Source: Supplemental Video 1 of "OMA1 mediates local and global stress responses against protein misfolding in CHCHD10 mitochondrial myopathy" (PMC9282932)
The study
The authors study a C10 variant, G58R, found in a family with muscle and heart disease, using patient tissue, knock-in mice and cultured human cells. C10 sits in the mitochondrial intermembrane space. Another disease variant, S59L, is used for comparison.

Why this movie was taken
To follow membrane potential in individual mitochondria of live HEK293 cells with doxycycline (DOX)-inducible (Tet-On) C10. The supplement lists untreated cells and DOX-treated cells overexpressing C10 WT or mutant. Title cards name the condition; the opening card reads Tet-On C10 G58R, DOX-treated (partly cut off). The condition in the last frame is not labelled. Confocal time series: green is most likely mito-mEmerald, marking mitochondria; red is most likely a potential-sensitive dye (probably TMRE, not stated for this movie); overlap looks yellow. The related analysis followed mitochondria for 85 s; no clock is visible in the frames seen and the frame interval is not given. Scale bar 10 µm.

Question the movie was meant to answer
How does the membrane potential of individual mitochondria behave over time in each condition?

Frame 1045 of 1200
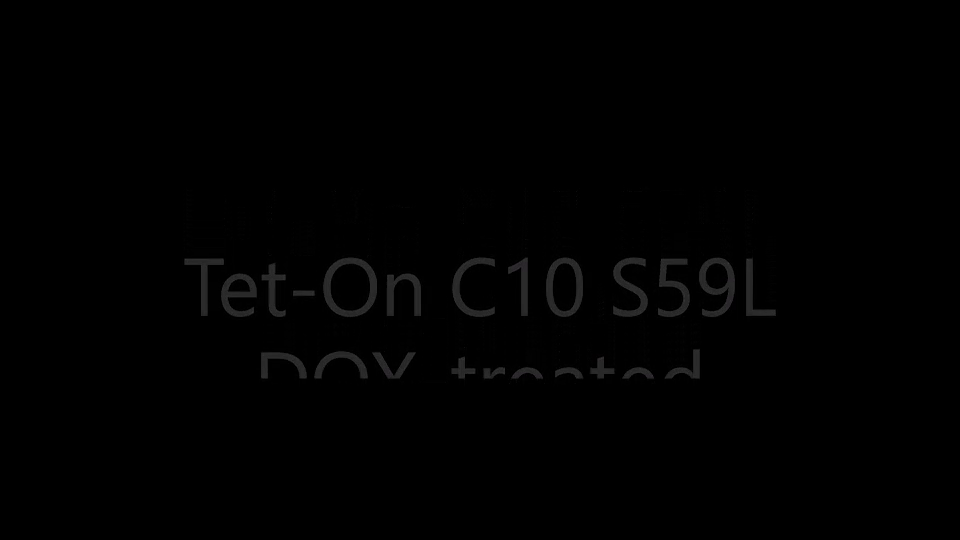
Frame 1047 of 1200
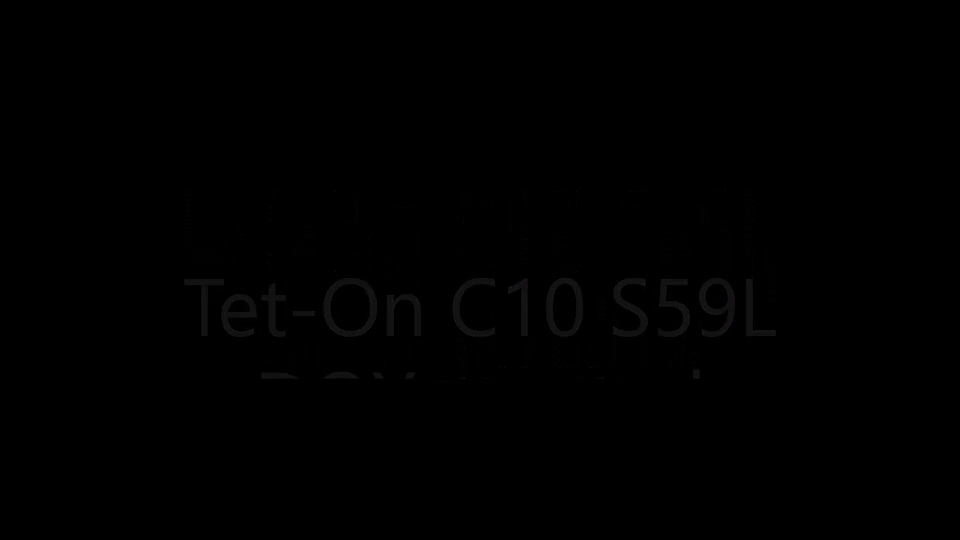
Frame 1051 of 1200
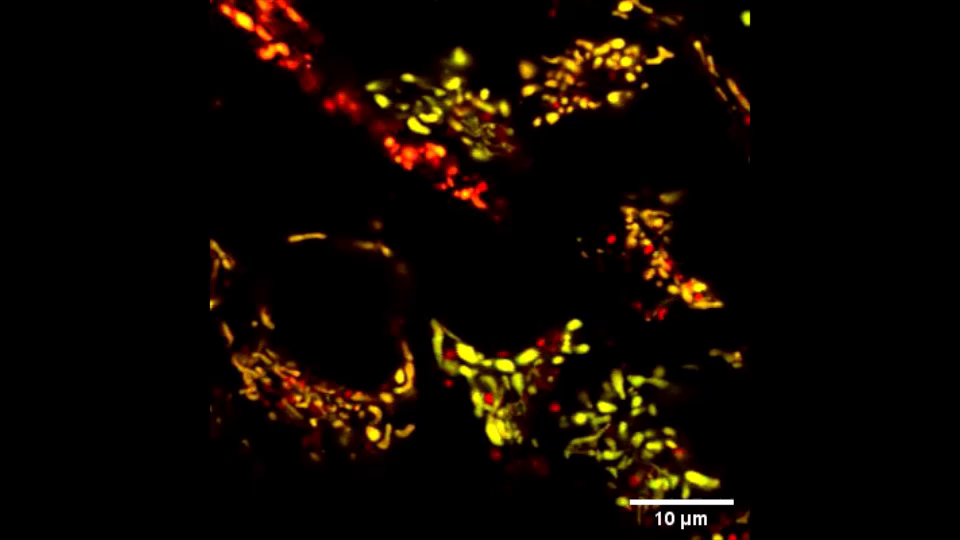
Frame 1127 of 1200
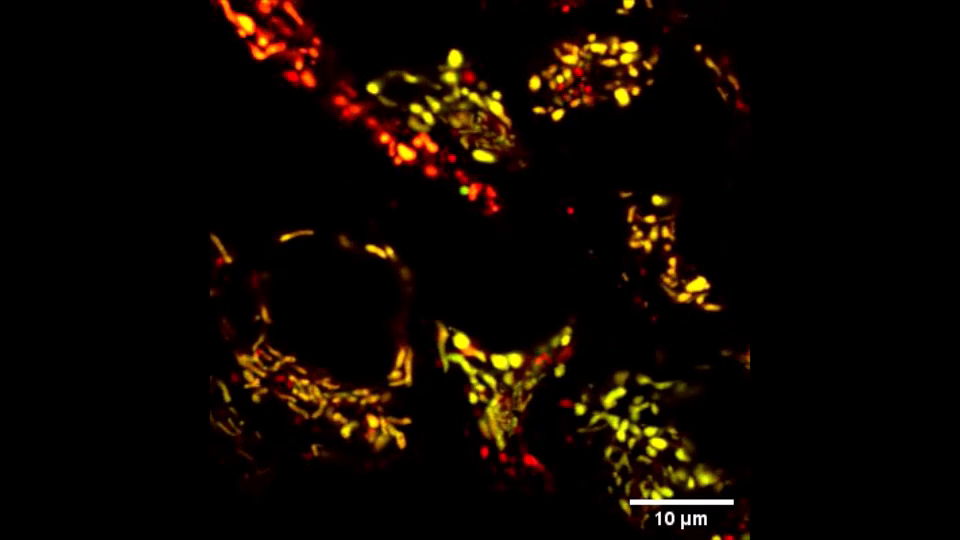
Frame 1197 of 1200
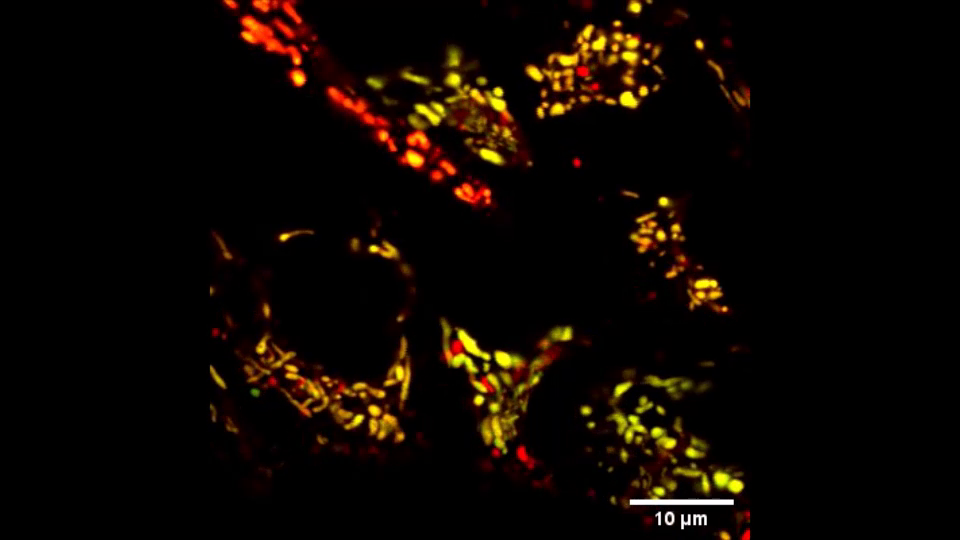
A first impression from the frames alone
Mutations at neighbouring residues give different behaviour: S59L mitochondria are swollen or short but electrically quiet. Seen: most S59L mitochondria keep dye from frame 1051 to 1197, although many are swollen ovals or beads. Only two clear single-organelle losses are noted, and the dip rate is about six times below G58R. Inference: residues 58 and 59 may disturb the membrane in different ways, such as a charged insertion that leaks versus aggregation or altered cristae without leak. Shape change and flicker can therefore be separated. Different expression level, time of induction or line could also explain it.

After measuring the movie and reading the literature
Only the G58R mutation makes mitochondria flicker
In these cultured cells one disease mutation (G58R) makes some mitochondria repeatedly lose and regain their electrical charge while its neighbour (S59L) hardly does, as the source paper already states and plots; the swollen look of the S59L field is shared with untreated cells.

What could not be tested comes first. The movie has one field per condition, and no protein level is shown at the 48 h of induction used for imaging. The swelling half of the finding was tested and failed.

The first reader saw the last two of four conditions; untreated G58R cells and WT-overexpressing cells are in the same file. Each condition is about 30 images held for five video frames.

Mitochondria were segmented on the green marker and linked between images. A more than two-fold jump in dye per marker occurred in 18 of 667 G58R tracks, against 0 of 725 S59L, 0 of 722 WT and 0 of 684 untreated tracks. G58R events fell in 7 of 9 blocks of the field, both early and late. Saturation does not explain S59L's quiet: unsaturated organelles gave 29.5 against 1.2 half-log2 steps per 1000 links, and 96.7-100% of artificial dye losses were recovered. The G58R cases viewed are same-organelle flickers.

Several measurements cut the other way. Most G58R mitochondria are stable, so a rank test of variability does not separate G58R from WT (p=0.14). S59L exceeds WT at the lowest threshold (13 of 725 against 4 of 722 tracks, p=0.048) and has more variable tracks than controls (5.2% against 2.0% and 0), though those viewed are mostly overlaps. One S59L organelle does turn green and recover. S59L is nearly, not absolutely, silent.

Swelling is not specific. S59L and untreated cells have equal median width (4.66 px), and untreated cells have more round organelles. A small S59L excess of very wide pixels is not seen when saturated objects are removed. Separation of shape from flicker by S59L is therefore not shown.

The paper already reports the electrical result. Its text says G58R, but not WT or S59L, destabilises potential, citing this movie; Fig 6H-I plots 60 mitochondria per condition from 3 replicates, S59L NS. Fig 6A-B shows similar C10 in the three lines to 16 h, with OPA1 cleavage significantly raised only by G58R. S59L is not shown harmless: complexes I and IV also tend down.

Mechanism is untested. The paper offers distinct toxic conformations, with hydrophilic substitutions at 58 fragmenting and hydrophobic ones insoluble; S59R fragments far fewer cells than G58R. Uncharged N and Q also fragment, so charge is not required for fragmentation, but none of these was tested for flicker.

Conclusion: a correct re-reading of a published comparison, with an unsupported shape claim added. Low interest.

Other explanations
(a) Expression or line difference: about 5%. For: separate lines, no 48 h blot. Against: similar C10 at 4-16 h; in a different, transfection experiment S59L was not lower than G58R (S8C).
(b) Field or cell choice: cannot be excluded from the movie; about 3% given the paper's replicates. Against: events in 7 of 9 blocks.
(c) Saturation hides S59L dips: about 2%. Against: unsaturated organelles are as quiet (2 of 1698 links) and injected dips are recovered.
(d) Tracking bias: about 2%. G58R links less well (66% vs 78%), so events may be lost or false links made; the top G58R cases viewed look like true flickers.
(e) Apparent S59L swelling is brightness and ordinary cell variation: about 85%. For: NT is as wide, and the excess goes when saturated objects are removed. Against: that filter may drop truly large organelles.
(f) Slight residual S59L instability: about 20%. For: 13 of 725 tracks vs 4 of 722 WT at >0.5, one clear reversible event. Against: viewed cases mostly overlaps; 0 at >1 log2; paper NS.

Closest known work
PMC9282932 (source; passages, Figs 2, 3, 6, S4, S7, S8 opened): same cells, same movie, same comparison, same conclusion. Left as new: only a shape measurement of this movie, which is negative.
PMC4718158 (passages opened): S59L-study patient fibroblasts show no basal ΔΨm difference; population flow cytometry, no flicker, no G58R.
PMC7997989 (passages opened): S59L fragments HeLa mitochondria, impairs respiration, is insoluble; no flicker comparison in passages read.
PMC10729859 (passages opened): OMA1 stress in G58R but not S59L liver; no potential imaging found.
PMC5331265 (search opening only, not opened): Opa1 loss does not alter ΔΨm fluctuations, background for separating shape and flicker.

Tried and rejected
Static greenness against 9 neighbours: WT scored highest through cell-to-cell dye and marker differences. Rank test of SD: insensitive to a flickering tail (G58R vs WT p=0.14), so step counts were used; reported all the same. Very-wide-pixel excess in S59L: not seen with saturated objects removed. The linker misses some events: the S59L transient at 1097-1121 was found by eye, not in the step top list.

